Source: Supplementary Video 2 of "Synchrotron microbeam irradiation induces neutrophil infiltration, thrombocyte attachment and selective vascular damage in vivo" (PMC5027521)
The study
The authors cut off part of one half of the caudal fin of adult zebrafish, let it regrow for 5-7 days, then sent a single X-ray beam (25 to 800 µm wide, 5000 Gy) across both the regrowing (immature) and uncut (mature) parts. They compare vessels, blood perfusion and blood cells between beam widths and tissue stages.

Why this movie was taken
It is part of the in vivo examination of fin vessels in anaesthetised Tg(fli1a:eGFP) fish. GFP, shown in greyscale, labels endothelial cells and a subpopulation of blood cells. The file has no descriptive caption; from the order of the supplementary items it is probably the regrowing fin after a 100 µm wide beam, about 6 h after irradiation, but width, time and fin part are not printed. Single panel, fluorescence stereomicroscope. The printed clock runs from 0 to about 6.2 s. Scale bar 500 µm.

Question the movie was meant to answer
What do the labelled vessels look like across the fin, and where, if anywhere, does blood move through them?

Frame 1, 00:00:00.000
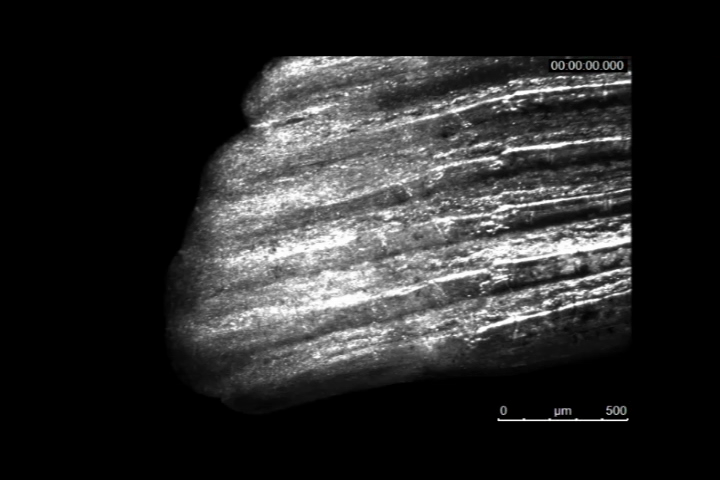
The fin is a set of bony rays joined by soft tissue. In a mature fin, an artery normally carries blood toward the tip within each ray, veins flanking it return the blood, and finer vessels between the rays link the two. After amputation, endothelial cells sprout into the regrowing tissue and form a dense plexus, which is later pruned into arteries and veins. An intense narrow beam tests whether these immature vessels break down or lose perfusion more readily than mature ones.

Here the fli1a:eGFP endothelium still fills most of the fin. Toward the body, long continuous vessels follow the rays, with finer mottled networks between them. Toward the tip they give way to a dense, speckled mesh, as expected of an unremodelled plexus, and the dim outermost rim probably holds few vessels. Several ray vessels step sideways or break beside short, twisted branches, at roughly the same level across neighbouring rays. This is probably the old amputation plane, or ray joints, although beam damage cannot be excluded. No obvious vessel-free band crosses the fin. GFP marks vessel walls as well as some blood cells, so a single frame cannot show whether blood is flowing; that needs bright cells or gaps to shift between frames.

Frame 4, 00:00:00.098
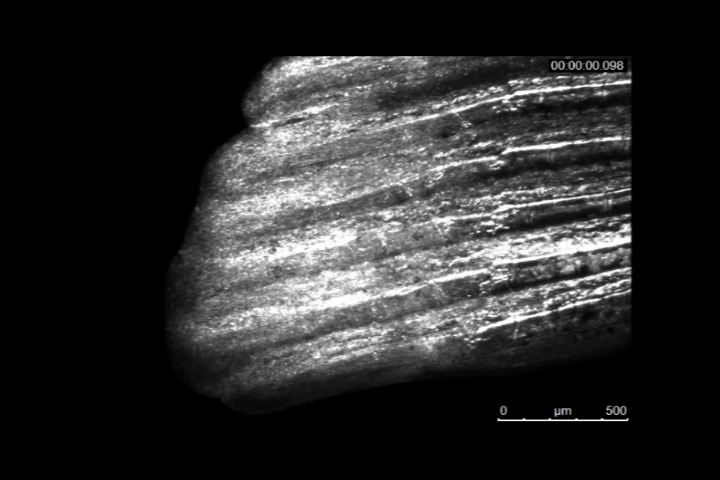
Blood is moving through the channels beside the rays, and it appears to be heading back toward the body, as venous return. In a tenth of a second the grains beside the five ray vessels have shifted together toward the body by about 5-10 µm, or roughly 50-110 µm/s, while the bright ray vessels, their sideways steps and the twisted branches hold still. Endothelial cells cannot move that fast, and drift of the fin would have carried the walls along too, so the grains are GFP-labelled blood cells, or unlabelled cells passing in front of bright walls.

The motion does not stop at the steps. It reaches about 0.25 mm tip-ward of them on the upper four rays, less on the lowest, and ends there at nearly the same level on every ray. Beyond it the bright plexus shows no transport. One short interval cannot yet tell lasting stasis from a brief pause, nor say whether the beam, the cut or normal anatomy sets this limit.

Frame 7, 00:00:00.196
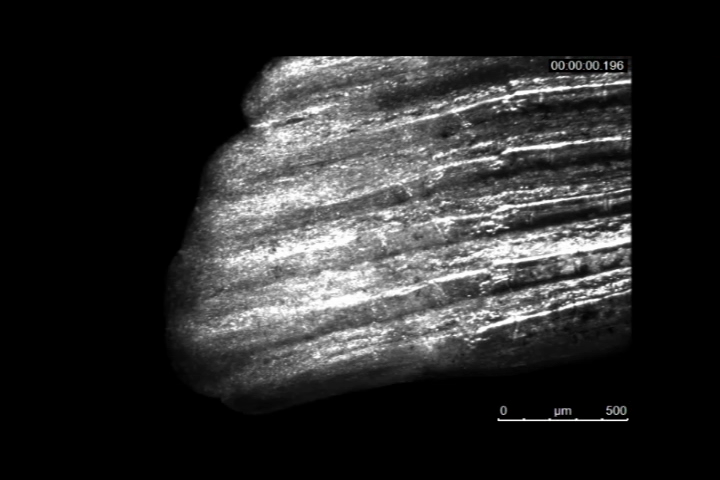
Blood keeps flowing toward the body in the veins beside the rays, at about 50-125 µm/s, slowest along the fourth and fastest along the lowest. The grains lie only some 10-20 µm apart but advance about 5-12 µm in a tenth of a second, so the same pattern can be recognised one step further along. Flicker cannot produce a shared shift in one direction, and the patchy tissue across the fourth vessel, the steps and the twisted branches stay as they were.

The limit of this flow is again in the same place, a nearly straight front across the neighbouring rays, about 0.25 mm tip-ward of most steps. Within less than 0.1 mm the channels pass from moving grain to speckle that keeps its pattern. The outer plexus therefore has plenty of labelled endothelium, but no detectable blood transport yet. A shared front is hard to explain by separate clots in each ray, and suggests something acting across the whole fin at one level.

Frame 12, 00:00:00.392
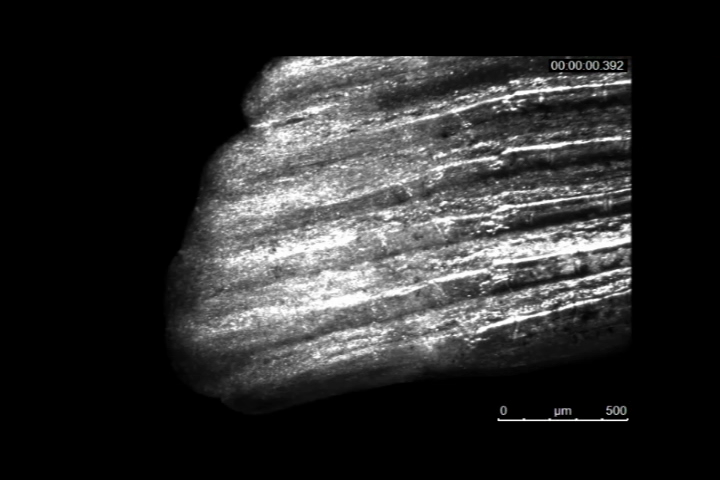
Blood continues toward the body in the ray veins without a visible pause, at about 55-105 µm/s. A close pair of bright spots bordering the channel beside the third vessel moves too, advancing about 10 µm toward the body in 0.2 s. They are therefore labelled cells travelling in or beside that vein, at about 40-60 µm/s, rather than fixed wall endothelium. The bright vessel walls, the twisted branches and the patchy tissue across the fourth vessel stay put.

The record has now covered about 0.4 s, perhaps one heartbeat in an adult zebrafish, although anaesthesia may slow the heart. In the veins each step has been similar, which fits venous return, where the pulse is normally damped.

The outer plexus beyond the shared front keeps its speckle in place through the same period. Returning blood must come from somewhere, so arteries are presumably supplying this region and crossing to the veins at or before the front.

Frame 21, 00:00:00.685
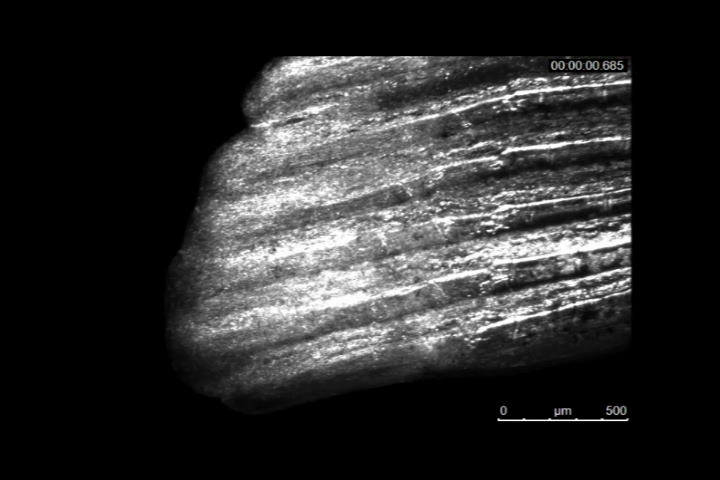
Blood now shows both halves of the fin circuit. On one side of the bright line along the first ray, the dense grain keeps moving toward the body at about 60 µm/s; on its other side, sparser cells run toward the tip at roughly 350 µm/s. The first is probably a vein and the second the ray artery. A similar but faster tip-ward stream, perhaps 0.8 mm/s, may run beside the third ray.

The contrast makes sense physiologically: a narrow artery carries blood fast, and wider veins return it slowly. The close pair of labelled cells beside the third vessel has advanced further toward the body at about 45 µm/s, so nothing arrests them here. Only some blood cells carry GFP, so the dark gaps between grains are probably plasma and unlabelled cells, mostly erythrocytes.

Venous motion still ends at the front just tip-ward of the steps, and the plexus beyond has not changed over 0.7 s, longer than a typical gap between beats.

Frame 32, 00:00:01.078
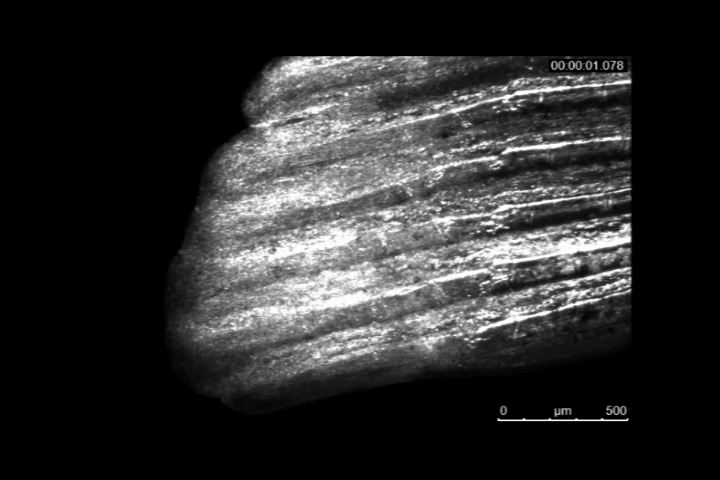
Venous blood keeps returning past the one-second mark at about 50-115 µm/s, with no stop in any channel. Tip-ward flow recurs on the opposite side of the bright line at about 400 µm/s along the first ray and perhaps 700 µm/s along the third. Artery and vein thus run side by side in opposite directions, and the broad grainy channels on the same side of several rays are the veins. The thin bright lines between them carry no visible cells and stay fixed, so they are probably walls or other stationary labelled tissue.

The outer plexus remains in marked contrast. Its speckle keeps the same pattern at each tenth of a second, whereas a passing stream with even a fifth of the veins' contrast should have altered it. Blood there is either not moving or moving too slowly, too sparsely or too faintly to register. Known regenerates at 5-7 days have perfused vessels behind a poorly perfused sprouting rim (PMC4780710; PMC8484481), so such broad stillness is not expected.

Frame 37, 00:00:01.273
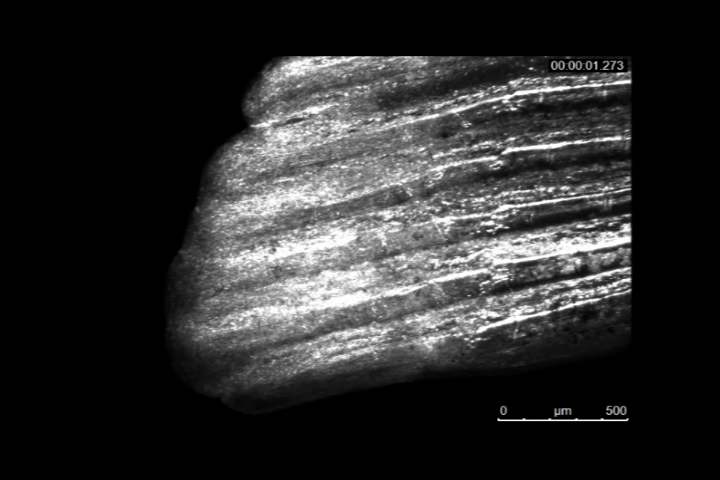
Blood keeps returning toward the body in the same veins, at about 55-110 µm/s. The grain moves more slowly close to the shared front and faster nearer the body along several rays, as expected if side vessels add blood on the way and the end nearest the front receives only a trickle. The channels remain about as wide and as densely filled as before, so cells leave about as fast as they arrive, with no jam building up on the body side.

The first ray's artery still carries cells toward the tip, at about 400 µm/s. Because the veins begin at the front, that arterial blood probably crosses into them at or before it, through cross-vessels. In other words the fin base is perfused by a shortened loop, while the plexus beyond lies outside it and still shows no transport.

No labelled cells visibly spill into the dark gaps beside the rays, but plasma leakage would be invisible because the GFP is inside cells.

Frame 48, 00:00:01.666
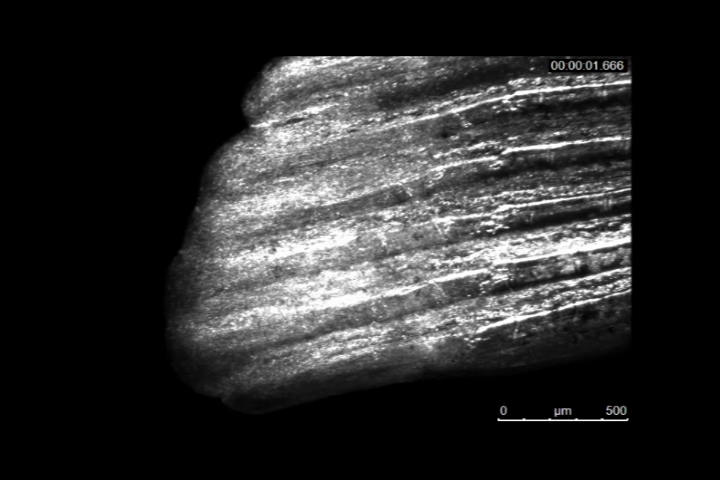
Blood keeps moving as before, toward the body in the veins at about 50-95 µm/s and toward the tip in the arteries beside the first and third rays. The bright outlines of the twisted branches beside the steps keep their shape, so most of that signal is wall endothelium. They are probably not empty, though: beside the third and fourth rays the thin arterial streams seem to bend through them on their way toward the front. These branches may be where regrown vessels joined the cut ones.

Short paired bars cross the first and third rays on the body side of the steps, about 0.27 mm apart, and probably mark ray joints. The steps lie only about 0.1-0.2 mm from the nearest bars, out of that rhythm, which favours the old amputation plane over an ordinary joint.

If so, the base of the regrown tissue carries blood for about 0.25 mm past the cut, and flow then ends at one level across the rays. The outer plexus remains unchanged.

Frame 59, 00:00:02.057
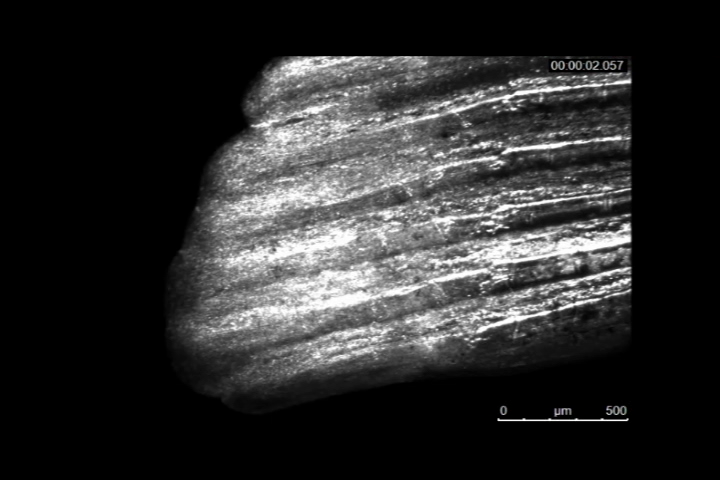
Venous blood keeps returning at about 50-100 µm/s as the record reaches two seconds, which should cover several heartbeats unless anaesthesia has slowed the heart strongly. Arterial cells still pass the other way, at about 370 µm/s beside the first ray and 760 µm/s beside the third.

In the broad venous band along the fourth ray the grain looks somewhat finer by the end. Its speed has stayed near 50 µm/s, at which a cell would smear by less than its own diameter between frames, so changing spacing of labelled and unlabelled cells is a better explanation than a surge.

The perfused channels show no lasting narrowing, stop or backlog, so clotting or constriction is not developing on the body side. Flow is nevertheless already absent beyond the shared front, and whatever closed that route, if it was open before, did so before recording began. The outer plexus keeps its endothelial signal and its speckle pattern, with no transport after two seconds.

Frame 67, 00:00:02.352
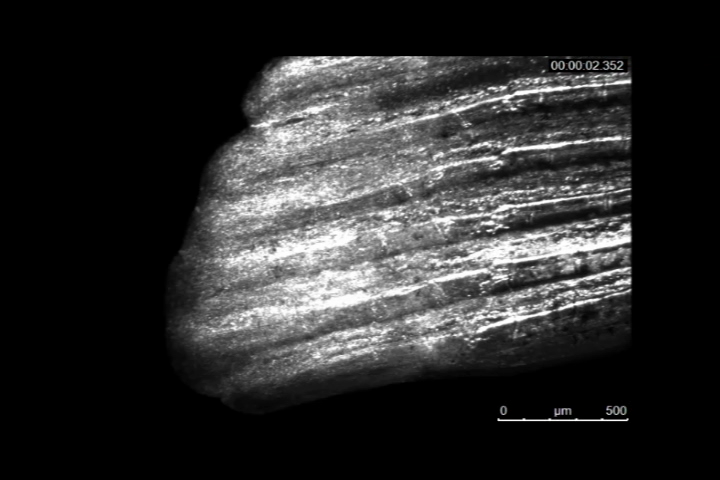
Blood returns through the base of the regrown tissue, as the second ray's vein now shows clearly. Tip-ward of the step, bright beads separated by dark gaps move toward the body and pass into the channel on the step's other side, at about 70 µm/s, while the bright vessel and twisted loop beside it stay fixed. If the step marks the old amputation plane, the joining of new to old vessels is open, and neither the cut nor the beam has closed it.

This moving stretch begins abruptly about 0.25 mm beyond the step. Tip-ward of that point, on the same ray, the speckle stays in place. The first, third and fourth veins begin at much the same level, so the limit lies in the young tissue and not at the old cut.

Arterial cells continue toward the tip beside the first ray at about 400 µm/s. The outer plexus, roughly the last 0.8-1 mm of the fin, still shows no transport.

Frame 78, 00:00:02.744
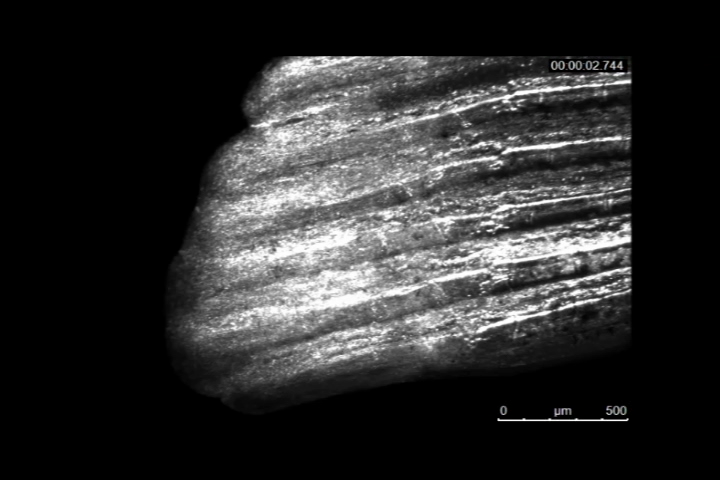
A slow, sparse stream becomes easy to see beside the crowded veins. In the tissue between the second and third rays, a few isolated labelled cells start as a tight group, spread into a looser row and move toward the body at about 45-55 µm/s, while the neighbouring walls and paired bars hold still. Successive positions of single cells can be followed here, so this is real transport through a fine vessel draining toward the body, not a change of focus. The row loosens partly because further cells enter behind.

The crowded veins carry blood the same way at about 55-110 µm/s, so this small vessel is similar in speed to the slower of them. Its cells are simply far enough apart to be told from one another, which suggests that labelled cells are a minority in the blood and that much of the denser venous grain includes unlabelled erythrocytes.

Arterial flow toward the tip continues beside the third ray. The plexus beyond the front remains still.

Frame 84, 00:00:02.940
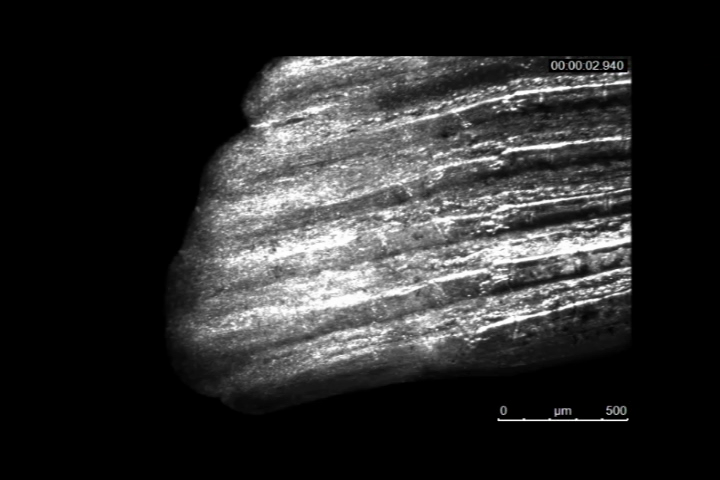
The sparse cells between the second and third rays keep moving toward the body at about 50 µm/s. The leading cell of the row advances another 10 µm or so and fades, probably as the vessel dips out of focus, while a fresh cell enters behind. The row therefore looks different at the end because its members have moved on and dimmed, without any burst or stop.

The main veins carry blood the same way at about 55-110 µm/s. Along the lowest ray the grain has become a more distinct row of beads at unchanged speed, probably labelled cells separated by plasma or unlabelled erythrocytes. Beside the first and third rays, arterial cells still run toward the tip at roughly 400 and 700 µm/s.

The vessel walls and the outlines of the twisted branches stay fixed. Beyond the shared front the plexus shows no transport, so nearly three seconds of steady inflow on the body side has not pushed visible blood into it.

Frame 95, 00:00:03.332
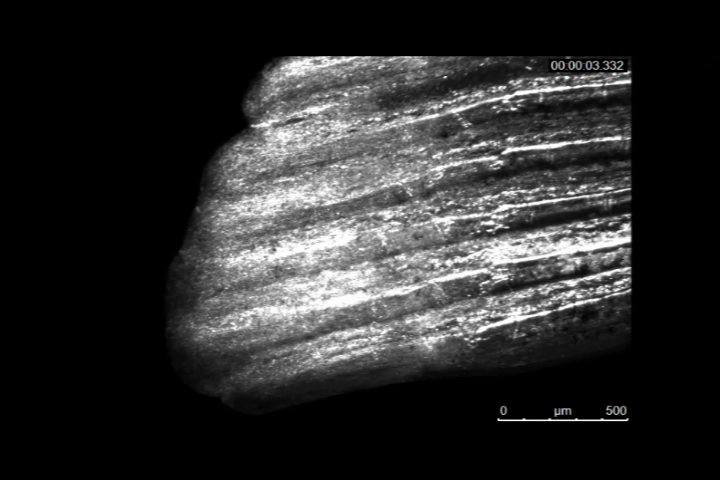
Venous return stays steady, at about 50-110 µm/s, with no sign of a beat-to-beat surge. The broad band along the fourth ray passes from even grain to coarser clumps and back, yet its cells keep advancing at about 50 µm/s, so the change reflects how labelled and unlabelled cells are grouped as they pass.

Between the second and third rays, a new compact group of two or three labelled cells enters the fine vessel and moves some 15-25 µm toward the body, at about 70 µm/s. It follows the same path as the earlier cells, so this vessel is a small open vein carrying occasional labelled cells.

Arterial cells still move toward the tip beside the third ray at about 700 µm/s, several times faster than blood in the adjacent vein. The walls and paired bars stay fixed. The flow still ends at the same level across the rays, and the plexus beyond it is unchanged.

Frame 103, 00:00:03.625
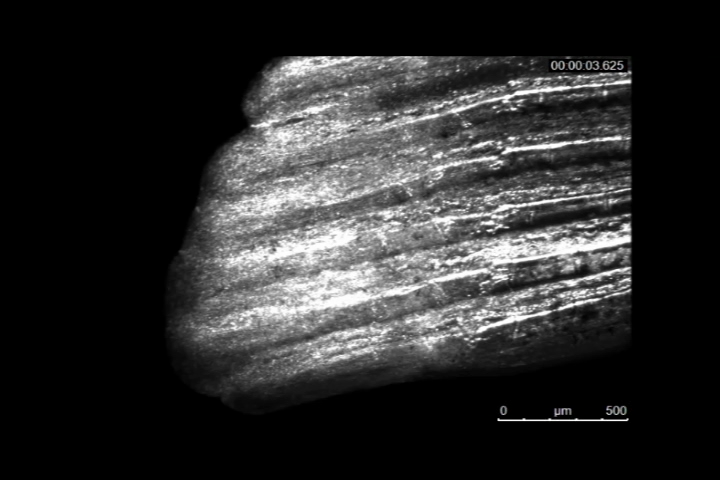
Blood moves at a steady pace in the veins, about 50-105 µm/s, so a heartbeat-linked pulse is not supported here. The fourth ray's band again looks even and then clumpier, but its cells advance by nearly the same distance at each step throughout. Uneven spacing of labelled cells explains the texture, and also the smoothing and brief dark gap along the lowest ray, which do not coincide with it.

Between the second and third rays the compact group stays together and moves a further 20 µm or so toward the body, at about 70 µm/s, while the paired bars stay fixed. The slow return through this fine vessel is therefore real and smooth, as expected downstream of small vessels that have damped the arterial pulse.

The arteries may still be pulsed; their cells move too far between frames for that to be judged. The front of perfusion has not shifted toward the tip or the body, and the outer plexus shows no transport.

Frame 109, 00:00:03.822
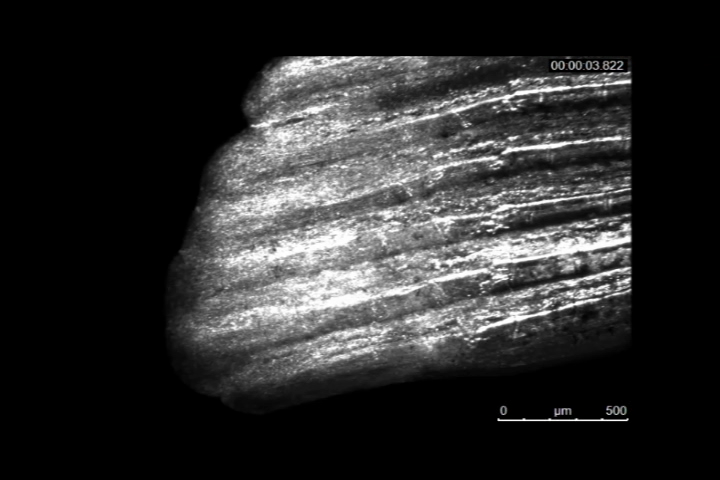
Venous blood keeps returning at about 50-125 µm/s. Coarse clumps in the fourth ray's band pass on and finer grain follows, mostly near the step, while the band's speed hardly changes; this is again a matter of which cells are passing, and gives no support to a pulse. The lowest channel, now more beaded, remains the fastest of the main veins.

Between the second and third rays, the compact group can still be followed. It edges another 10 µm or so toward the body, begins to string out and dims, while a separate cell lies further along the same path. Cells in a narrow vessel commonly separate like this if they travel at slightly different speeds.

Beside the third ray, arterial cells still run toward the tip. The walls, the outlines of the twisted branches and the paired bars hold still. The plexus beyond the front keeps its pattern, so the boundary between moving and still blood has been constant for almost four seconds.

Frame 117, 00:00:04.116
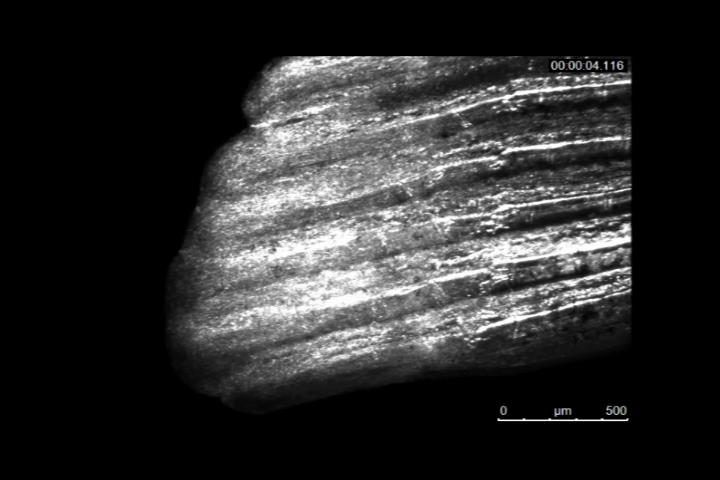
Venous return continues at about 55-110 µm/s, and its step-by-step speed shows no regular rise and fall. Texture alone can still mislead: along the lowest ray, beads and gaps give way to a more even filling and then to short bright streaks within about 0.1 s, but the cells keep travelling at about 110 µm/s. They are passing in uneven groups.

The compact group between the second and third rays reaches the point where earlier cells also dimmed, and fades there by the end, as fresh single cells appear upstream. That fading is probably the vessel leaving the focal plane, or passing under less transparent tissue, because cells do not pile up there.

Beside the third vessel the venous grain moves on, and arterial cells pass it toward the tip at several hundred µm/s. The walls and paired bars hold still. The plexus beyond the front still shows no transport, although the tissue on its body side is continuously supplied.

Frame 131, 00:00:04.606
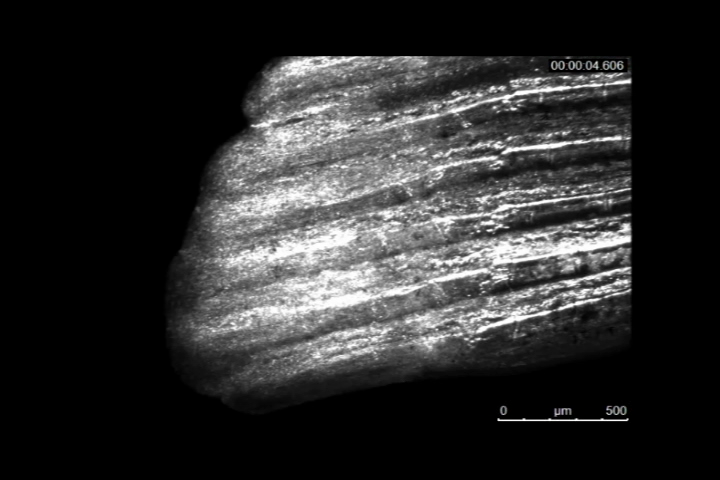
Blood moves along the first ray in the same way as the others: beads and dark gaps beside its step travel toward the body at about 50 µm/s, and arterial cells on the other side of the bright line go toward the tip at about 330 µm/s. The main veins together return blood at about 50-90 µm/s. Along the lowest ray, streaks, gaps and beads follow one another as differently packed blood passes.

Not every bright bead need be a labelled cell. Erythrocytes outnumber other blood cells and their haemoglobin absorbs light, so part of the grain may be dark red cells crossing bright walls. Either reading requires moving blood.

In the outer plexus, about 0.15 mm beyond the front on the second ray, one spot in a short cross-branch slowly brightens without travelling along the ray. It may be a labelled cell creeping or settling in nearly stagnant blood, though a focus change is possible. It is nothing like the streaming on the body side.

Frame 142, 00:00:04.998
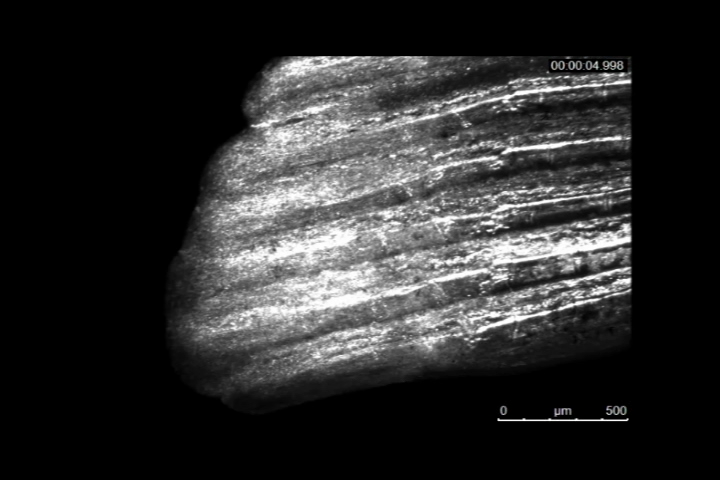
Blood keeps returning through the ray veins at about 60-100 µm/s as the record nears five seconds, while arterial cells go toward the tip beside the first and third rays at roughly 430 and 680 µm/s. The fourth ray's band coarsens slightly and then ends finer, but its flow goes on at about 70 µm/s with no beat.

A useful control lies just tip-ward of the twisted branches below the fourth ray, where an isolated bright spot keeps its place throughout. It is probably wall endothelium or an arrested cell. Because it lies inside the perfused zone and survives every frame, neither noise nor movement of the fin can account for the travelling grain around it.

The outer plexus behaves like that spot and not like the veins: its many small speckles also stay where they are. They are therefore probably endothelium with, at most, stationary cells inside, and the bright signal there says that the vessel lining is present, not that blood is passing.

